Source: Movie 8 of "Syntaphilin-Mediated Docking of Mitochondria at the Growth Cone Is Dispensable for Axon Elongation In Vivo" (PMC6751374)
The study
The authors film mitochondria in single retinal axons growing along the optic tract of live, anaesthetised zebrafish embryos at about 50-55 h after fertilisation, and test what the mitochondrial anchoring protein Syntaphilin does there.

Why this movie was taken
It is an example from a double mutant lacking both Syntaphilins (snpha and snphb). Left panel: merge, mitochondria green (mitoEGFP), axon and growth cone red (TagRFP on plasma membrane and actin filaments); overlap looks yellow. Right panel: mitoEGFP alone, white. Each frame is a confocal maximal projection, lateral view, anterior left, 1 min apart, for about 2 h. Clock is hours:minutes. Scale bar 5 µm.

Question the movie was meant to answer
Without Syntaphilins, where are mitochondria in the growth cone and adjoining axon, how do they move, and how does the growth cone behave over time?

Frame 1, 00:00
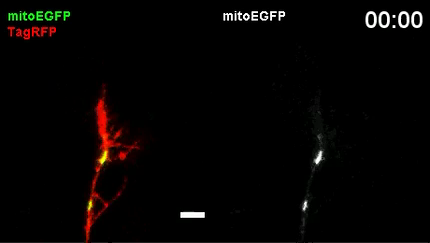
A retinal ganglion cell axon is extending along the optic tract, presumably toward the tectum, led by a growth cone that steers and pulls it forward. In growth cones generally, actin drives filopodia and lamellipodia at the periphery, while microtubules fill the axon shaft and the central domain. Kinesin and dynein carry mitochondria along those microtubules, and the mitochondria supply ATP and buffer calcium. In mature axons Syntaphilin docks mitochondria to microtubules and holds them still. This cell lacks both Syntaphilins, so the movie asks whether mitochondria still stop at the growth cone without that anchor, and whether advance suffers if they do not.

At the start the growth cone is elongated and polarised, with a thick leading portion tapering to a thin tip and several filopodia reaching out on its posterior side. Further back, the shaft also bears slender side processes. The mitochondria are concentrated in a compact cluster about 3 µm long at the growth cone's base, with a smaller group roughly 10 µm behind in the axon. The leading portion has only faint mitoEGFP, so few if any mitochondria have entered it, perhaps because microtubules are sparse there. Mitochondria can thus occupy the growth cone's base without Syntaphilin, but one frame cannot show whether they are parked or passing through.

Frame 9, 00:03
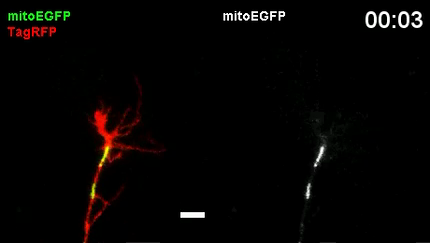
The growth cone is reorganising its actin-rich periphery rather than advancing. The thick leading lobe shortens by about 2-3 µm, mostly in the first minute, and sprouts short filopodia. Meanwhile a posterior filopodium lengthens by roughly 5 µm, and by 00:03 another long one curves forward past the lobe. The cell is probably sampling its surroundings, with actin polymerisation winning in some protrusions and retrograde flow or contraction in others.

The trailing mitochondria move toward the growth cone, about 1 µm by 00:02 and another 2 µm in the next minute, passing a side process as they elongate. This direction suggests kinesin. The net speed is well below typical kinesin runs, so brief runs and pauses could be hidden between frames. The front cluster stretches to about 4 µm along the shaft but stays at the base, and no distinct mitochondrion enters the lobe or filopodia. Mitochondria can therefore linger there for at least three minutes without Syntaphilin.

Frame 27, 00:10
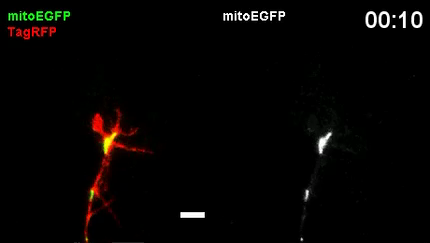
The mitochondria are moving into the growth cone without Syntaphilin, but they bypass the old leading lobe. The front cluster stretches along the axon by 00:06, then gathers forward into a compact wedge by 00:09, about 3 µm ahead of its 00:03 position. Its tip now points into the base of a forward process beside the lobe. Microtubules have probably entered that side, though they are unlabelled; fusion, bundling or arrival of an extra mitochondrion could also explain the changing cluster.

The trailing mitochondria reverse: they drop back about 4 µm past the side process by 00:05, then return more slowly. This suggests alternating dynein and kinesin activity, and shows that their earlier forward movement was not a committed delivery.

Meanwhile the growth cone gains no ground. The lobe narrows, its neck thins, and the long forward-curving filopodium loses roughly 10 µm. The cell may be abandoning the lobe and shifting its growth axis, but whether mitochondria drive or follow this is unclear.

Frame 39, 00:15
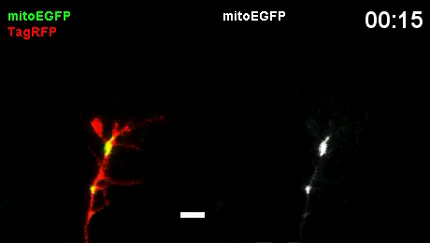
The growth cone is building up its posterior side, while the mitochondria pause at the base of the new outgrowth. From 00:12 to 00:15 a filopodium on that side lengthens by about 6-7 µm, fastest in the first minute, and its base thickens. The upright process beside it and the older posterior filopodium shorten, and the shaft extends a side process to about 8 µm. Actin assembly therefore continues in protrusions without distinct mitochondria, although ATP could diffuse from nearby. The old lobe persists, with no net advance.

At 00:12 the front cluster separates into a rounded body and a short rod in the process, then closes up again. It therefore probably holds at least two mitochondria, shuffling rather than docked. By 00:15 it sits roughly 1 µm further back, so the earlier entry has stalled. The trailing group rounds up and creeps forward about 1 µm, near the side processes. Slow, balanced motor pulling or some other tether could hold both groups without Syntaphilin.

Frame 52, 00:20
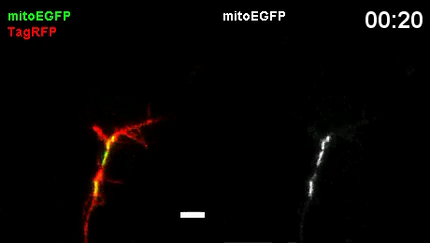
The growth cone's mitochondria disperse along the axon while its actin-rich membrane continues to shift posteriorly. The front cluster stretches at 00:16 and by 00:17 resolves into short pieces at the fork and longer segments reaching back almost to the trailing group. By 00:18 a gap opens and the trailing group has become a rod about 5 µm long, which then shortens to about 3 µm. Some front mitochondria probably moved backward and joined it, suggesting dynein-driven transport, though stretching or fusion could contribute. The separation supports the earlier view that the cluster held several mitochondria, loosely gathered rather than docked. A short piece nevertheless stays at the fork, so some still linger without Syntaphilin.

Meanwhile the old lobe shrinks to a thin stub, mostly after 00:18, supporting its abandonment. The posterior outgrowth thickens and branches, with no clear gain in reach, while the shaft's side process loses about 4 µm. Its remodelling therefore continues as mitochondria spread away, without any distinctly entering its outer branches.

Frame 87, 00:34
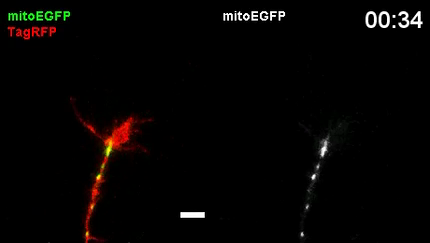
The growth cone turns its branched posterior outgrowth into one compact body, and its mitochondria enter that outgrowth briefly before withdrawing. The front mitochondria move about 2 µm into its base by 00:22 and stay bent along it until about 00:28. By 00:32 they have fallen back to the neck and bunched into a bright cluster, so the entry lasted several minutes but was temporary. Microtubules probably reached that base and then shifted or retracted, though net dynein pulling would look similar.

The old stub shrinks to a nub by 00:26 and is gone by about 00:30, supporting its abandonment. By 00:31 the outgrowth has shortened and broadened. A new anterior filopodium shoots out within a minute or two, reaches about 12 µm by 00:32 and is already shortening slightly by 00:34. The cell again explores forward while its mitochondria sit behind.

Between 00:26 and 00:29 the trailing rod gives way to small mitochondria strung along the shaft, suggesting fission, departures or both. Another appears far back by 00:29, either arriving from the soma or leaving the rod. Without Syntaphilin, then, the shaft population disperses while the neck keeps a cluster.

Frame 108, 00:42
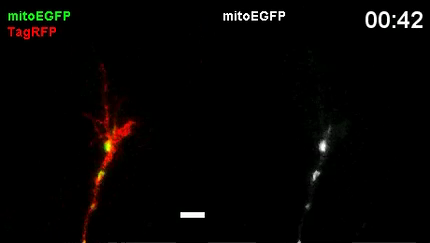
The growth cone is swinging its exploration forward without yet advancing. The anterior filopodium shortens from 00:34, and new forward filopodia sprout by 00:36. By 00:38 two of them reach about 11 µm and most posterior filopodia have withdrawn. Both shorten by 00:41, then one extends roughly 6-7 µm in a minute to about 14 µm while the other fades. This suggests renewed actin assembly at its tip. The posterior body narrows, perhaps starting a second change of axis.

The neck mitochondria compact into a rounded cluster by 00:38 and hardly move thereafter. From 00:38 a thin, faint mitoEGFP strand reaches 3-4 µm ahead, between the forward filopodia and posterior body. It is probably a slender mitochondrion following microtubules into the new outgrowth.

Behind them, small mitochondria join into a rod, separate and regroup, while one further back stays within about 1 µm for eight minutes. Mitochondria can therefore pause in both neck and shaft without Syntaphilin, perhaps through balanced motors or other tethers.

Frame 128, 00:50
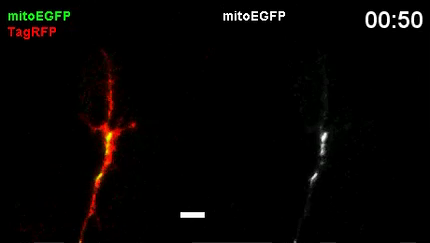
The growth cone commits to its forward axis, and its mitochondria line up behind it. The long anterior filopodium extends from about 14 µm to roughly 20 µm by 00:46, fastest in the last minute, then loses a few micrometres while its proximal part thickens by 00:50. The posterior body thins to a narrow process. Membrane and actin are probably being redistributed into the new leader, supporting the second axis change.

The rounded neck cluster takes in or loses its thin leading strand by 00:45, then stretches to about 5 µm as a segmented column whose front has moved 1-2 µm forward to the filopodium's base. Microtubules may be bundling along this axis. Faint mitoEGFP within the filopodium follows the membrane and could be bleed-through, so entry is unproven.

The shaft rod elongates and shortens with little net travel. The mitochondrion further back drifts rearward about 3 µm by 00:47, brightens as if joined by another, and is gone one minute later. Its pause was therefore temporary, and dynein probably carried it away.

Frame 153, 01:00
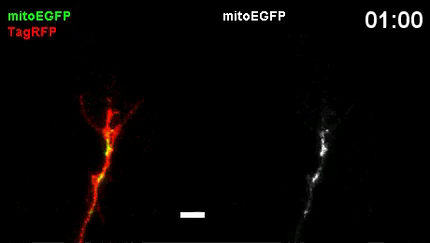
The growth cone withdraws its leading filopodium and explores on several fronts again, so the commitment to that axis reported at 00:50 was premature. The filopodium loses roughly 9-10 µm, mostly between 00:51 and 00:55, and thickens into a short branched stump. Its adhesions probably failed while contraction or retrograde flow outpaced actin assembly. Flanking filopodia meanwhile grow, the anterior one by 00:55 and a posterior one, by several micrometres, after 00:58. The fork gains no ground.

The front mitochondria gather into a compact cluster at the neck by 00:53 and stay through 00:58, while the leader collapses just ahead. Their presence nearby therefore does not ensure its stability. By 01:00 the bulk of the cluster has slipped back about 2 µm, leaving a small piece near the fork, perhaps through dynein pulling or rearranged microtubules.

The shaft rod barely travels. Behind it, another mitochondrion advances about 4 µm between 00:53 and 00:55, then creeps. Kinesin-driven delivery continues, and pausing occurs without Syntaphilin.

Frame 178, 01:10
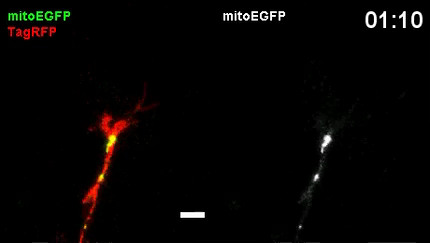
The growth cone trades its failed leader for a posterior axis while its mitochondria gather tightly at the neck. A posterior filopodium first lengthens to about 14 µm by 01:02, but it has collapsed by 01:04. The central stump shortens into a hooked lobe by then, and the anterior filopodium withdraws over the next few minutes. New posterior filopodia branch from 01:06, and the longest reaches about 12 µm from the neck by 01:10. Actin assembly is probably shifting to that side, but the neck gains no ground.

The front mitochondria regather by 01:03, so the rearward shift at 01:00 was only a brief stretch. They compact to about 2 µm by 01:06, then lengthen slightly, staying just behind the fork while protrusions turn over ahead. A microtubule boundary or other tether may hold them without Syntaphilin.

The shaft rod moves forward 1-2 µm by 01:03, slips back by 01:08 and shortens. The mitochondrion behind it steps rearward almost 5 µm by 01:08, then recovers about 2 µm. Its earlier advance was therefore not a committed delivery, and kinesin and dynein probably alternate.

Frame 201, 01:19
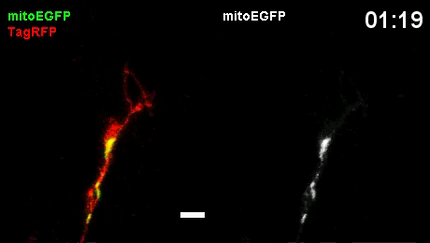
The growth cone consolidates its posterior axis, and mitochondria begin to align with it. The hooked central lobe merges into one body by 01:14 and then narrows. The thin posterior process persists, and its branch point, about 8 µm beyond the neck, thickens from 01:16. This is probably actin and membrane building a secondary growth cone on a slender stalk. Its filopodia still turn over: one gains about 7 µm within a minute, then loses roughly 4 µm by 01:13. The neck has not advanced.

The front mitochondria round up until 01:13, then elongate into the stalk's base by 01:16-01:17, perhaps along newly captured microtubules, but slip back 1-2 µm by 01:19. None distinctly enters the distal swelling.

Behind them, a small mitochondrion advances roughly 7 µm between 01:11 and 01:14, while another follows. The shaft fills with short pieces, then a longer rod forms beside the side process, probably by joining. Delivery from the shaft continues, with pausing, without Syntaphilin.

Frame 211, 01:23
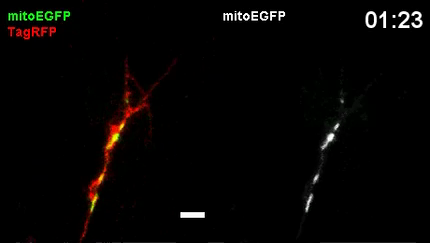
The growth cone's mitochondria resume forward movement as its posterior axis breaks up into long filopodia. A small rod sits 3-4 µm ahead of the neck cluster by 01:20 and stays in the stalk's base, while the cluster itself creeps forward about 1 µm. This fits kinesin-driven exit along microtubules, followed by a pause without Syntaphilin. At 01:23 a tiny mitoEGFP spot appears about 5 µm beyond the rod, at the base of the forward filopodium. It is possibly the first mitochondrion to reach a filopodium, but one frame cannot establish entry.

The distal swelling fills out by 01:21, then thins as a filopodium of roughly 10 µm appears within a minute and another curves rearward. Actin and membrane are probably being redistributed, so the secondary growth cone inferred at 01:19 is not stable. The forward filopodium gains about 5 µm, then loses most of it; the neck does not advance.

In the shaft, one mitochondrion inches ahead while two behind converge into a rod, by contact or fusion.

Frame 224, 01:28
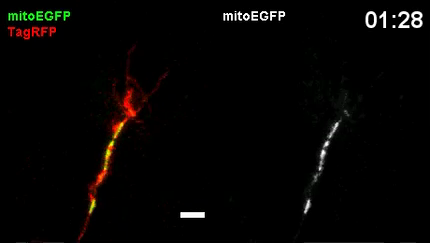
The growth cone moves its body forward: a new compact body forms at the stalk's former branch point, while the mitochondria first follow and then spread back along the axon. The forward process thickens by 01:24 as the rearward-curving filopodium withdraws, and short filopodia sprout around it. By 01:28 this body sits roughly 5 µm ahead of the old one at the neck, which has thinned toward axon-like width. Actin and membrane have probably shifted into the distal site while the stalk consolidates into shaft. The long posterior filopodium loses about 3 µm by 01:28, when the forward one extends roughly 4 µm in a minute.

The small rod reaches the new body's base by 01:24, about 2-3 µm ahead, but by 01:25 it has apparently rejoined the cluster. The tiny spot at 01:23 leaves no persistent mitochondrion in the filopodium, so entry was not sustained. The cluster compacts by 01:27, then unravels within a minute into a chain about 10 µm long, mostly rearward. Dynein probably pulls loosely gathered mitochondria back, as at 00:17, though stretching could contribute. The shaft rod behind shortens but barely travels, so pausing and rapid redistribution coexist without Syntaphilin.

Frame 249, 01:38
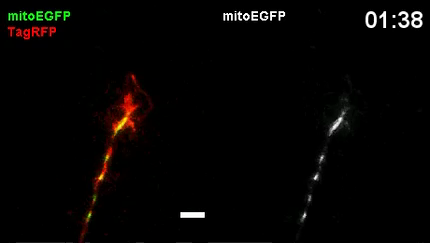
The growth cone pulls its exploratory reach inward and rounds up, while its mitochondria re-sort into a front group and a string along the shaft. The forward filopodium loses about 6 µm by 01:33. The posterior filopodium disappears by 01:31 as another grows back from the forward process, reaching about 14 µm by 01:35 and curling inward by 01:38. The body sprouts short spikes around its base and holds the position it reached at 01:28, probably because actin assembly still outpaces stable adhesion.

The chain left by the unravelling breaks by 01:30. Its leading part becomes a slender rod about 5 µm long, then the whole rod shifts forward about 2 µm by 01:38, bringing its front into the body. The mitochondria are thus following the body after it moved. This fits renewed kinesin pulling, although shape change or fusion could contribute.

Beside the shaft's side process, one mitochondrion stays within about 1 µm from 01:31 to 01:38, while the rod behind resolves into two pieces. Individual mitochondria can thus stop for minutes without Syntaphilin, probably by balanced motors or other tethers.

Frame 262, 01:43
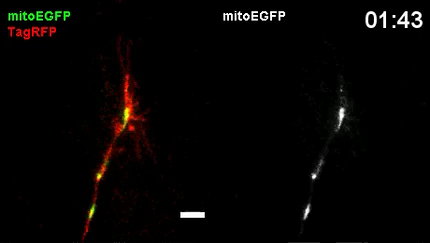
The growth cone reverses its inward pull and drives a slender leader forward, with its mitochondria swinging into line behind. The rounded body narrows and stretches while the filopodium at its tip gains about 7-8 µm, mostly after 01:40, and splits into thin branches by 01:42-01:43. The inward-curling filopodium fades, while rearward ones sprout from the body's base at 01:40 and reach roughly 8 µm. Actin assembly therefore still feeds opposing directions, and the base barely advances.

A small mitochondrion appears just behind the front group at 01:39 and seems to join it by 01:40. The group then shifts forward about 1 µm and turns into the leader's base, perhaps along realigned microtubules. Faint mitoEGFP beyond it follows the membrane, so further entry is unproven.

In the shaft, one mitochondrion holds its place beside the side process for all five minutes, although a rod forms there and disperses ahead of it. Two pieces behind join into a rod, which then shortens. Long pauses thus persist without Syntaphilin.

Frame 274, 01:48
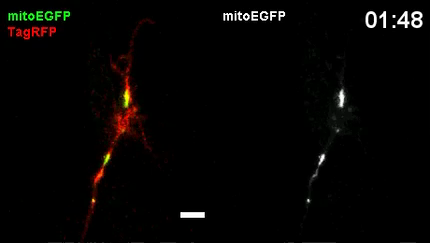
The growth cone now draws its mitochondria well into the forward leader, the clearest entry so far. The front group advances about 0.7-0.8 µm per minute, so by 01:48 it lies 3-4 µm further on, beyond the spiky membrane around the fork. This steady creep is far slower than typical kinesin runs. Microtubules may be advancing into the leader and carrying the group along, although short motor runs with pauses could look the same.

The leading filopodium meanwhile gains roughly 6 µm, bends posteriorly by 01:46 and sprouts curling side branches behind its tip. Actin still explores ahead, and the fork itself has not advanced.

Behind, a small mitochondrion holds within about 1 µm at the fork from 01:44. The long-paused one beside the side process apparently merges into a rod that compacts 3-4 µm ahead by 01:47, so its stop was temporary. The rearmost rod dwindles abruptly to a spot at 01:45, probably because a mitochondrion left, and the spot creeps forward about 2 µm. Pausing and delivery both continue without Syntaphilin.

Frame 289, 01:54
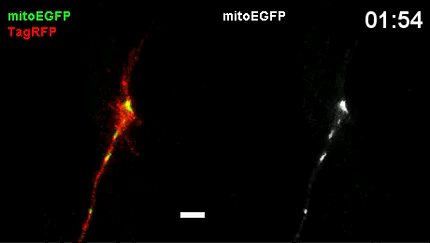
The growth cone again pulls in and thickens its leader, and the mitochondrial entry seen at 01:48 stalls. The front group holds its position until 01:53, then drops back 1-2 µm in the last minute and compacts into a wedge. Its membrane-rich body now reaches up around that wedge, so the growth cone may be consolidating there. Net dynein pulling or a microtubule shift could explain the retreat. The leader loses its curled tip by 01:50 and its looping branches by 01:52, leaving a broader process. A posterior filopodium retracts, and a new one of roughly 5 µm appears by 01:54.

The mitochondrion paused at the fork advances about 3 µm by 01:52, close behind the front group. The shaft rod lengthens, then splits by 01:53; its pieces move in opposite directions, suggesting it held at least two mitochondria or underwent fission. The rearmost spot slips back about 2 µm from 01:50, while another appears behind it at 01:52 and is gone by 01:54. Bidirectional transport thus continues without Syntaphilin, alongside a front group that paused for several minutes.

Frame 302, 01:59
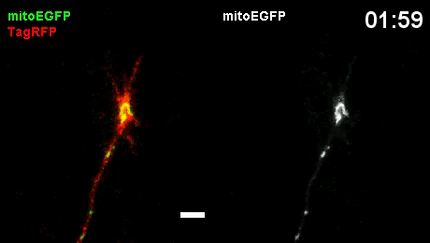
The growth cone ends the movie by pulling in its leader and packing mitochondria into its central body. The leader splits in two at 01:55, loses its anterior branch by 01:57, and its posterior branch shortens by about 7 µm by 01:59. The membrane compacts around the mitochondria while a new anterior filopodium sprouts.

The front wedge spreads into an arch by 01:58, then a hairpin about 4-5 µm long. The mitochondria may follow looped microtubules; in cultured sensory neurons, Wnt-induced growth cone pausing is followed by microtubule looping (PMC4529215). Microtubules are unlabelled here, and several mitochondria lying side by side could look similar. The mitochondrion following behind creeps forward about 1 µm, then vanishes from the neck as the hairpin lengthens, so it probably joined it.

In the shaft, the rearmost spot and another behind it, visible again from 01:55, barely move. Without Syntaphilin, mitochondria thus still gather in the growth cone and pause for minutes. Over two hours, vigorous remodelling has brought the growth cone's base forward about 6-8 µm, but this one axon cannot show whether Syntaphilin loss changes that pace.

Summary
This retinal axon explores by building and withdrawing actin-rich protrusions, while mitochondria, probably moved by kinesin and dynein, collect just behind. The first lobe was abandoned by about 00:30. A forward leader extended by 00:46 and withdrew by 00:55. From 01:10 a posterior stalk carried a second swelling. By 01:28 the growth cone's body had re-formed at that branch point, about 5 µm ahead. Another leader extended after 01:40 before pulling in by 01:59.

The front mitochondria clustered at the neck but dispersed at 00:17 and 01:28, then regathered. They entered outgrowth bases at times, most clearly by 01:48, and ended in the central body. Shaft mitochondria moved both ways, with pauses of minutes.

Over two hours the mitochondria-rich region moved roughly 10 µm and the growth cone's base about 6-8 µm. The mitochondrial front gained about 4 µm by 00:10, then nothing net until 01:19. It advanced about 10 µm by 01:48 and fell back about 2 µm by 01:59. Shaft side processes shifted about 2 µm forward in the first 25 minutes, so part of the early gain may be whole-axon movement or tissue drift. Drift is unlikely to explain the later gain, because a shaft mitochondrion behind stayed put through most of it.

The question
The movie answers partly. Without Syntaphilins, mitochondria concentrate at the growth cone's neck and central region (00:00, 01:10, 01:59), with others strung along the adjoining shaft (01:38). None was shown to persist in a filopodium. They creep, reverse, separate and regroup (00:17-00:20, 01:28, 01:43-01:48), yet can hold position for minutes (01:38-01:43). The growth cone mostly remodels in place until about 01:20, then advances in steps. Syntaphilin is therefore not required for mitochondria to gather or pause here. A companion control movie from the same study also shows a compact neck cluster lasting over an hour, which then strings back along the axon, so these behaviours are not peculiar to the mutant. Two single axons and one-minute sampling cannot show whether pausing, speed or growth is altered.

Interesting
1. The front cluster unravels and regathers, suggesting loose, reversible retention by another tether, balanced motors or a microtubule boundary. I am confident of the redistribution, not its cause. Faster imaging with photoconverted mitochondria and labelled microtubules, then perturbing myosin or candidate tethers, would separate these.

2. Mitochondria may follow growth more than lead it. The leader collapsed at 00:51-00:55 with them close behind. The growth cone's body then moved about 5 µm forward by 01:28, before most of the mitochondria caught up between 01:28 and 01:48. ATP or calcium effects could still reach further. I am moderately sure of the order, but it is one axon. ATP and calcium sensors, plus local mitochondrial inactivation, would test it.

3. Mitochondria formed a hairpin at 01:59 as the leader withdrew. They may follow a microtubule loop, like those seen after Wnt-induced pausing in cultured sensory neurons (PMC4529215). The control growth cone briefly shows a similar hook, so it need not reflect Syntaphilin loss. My confidence is low, because a projection could make neighbouring mitochondria look continuous. High-resolution volumes with labelled microtubules would show whether a loop exists and opens when growth resumes.

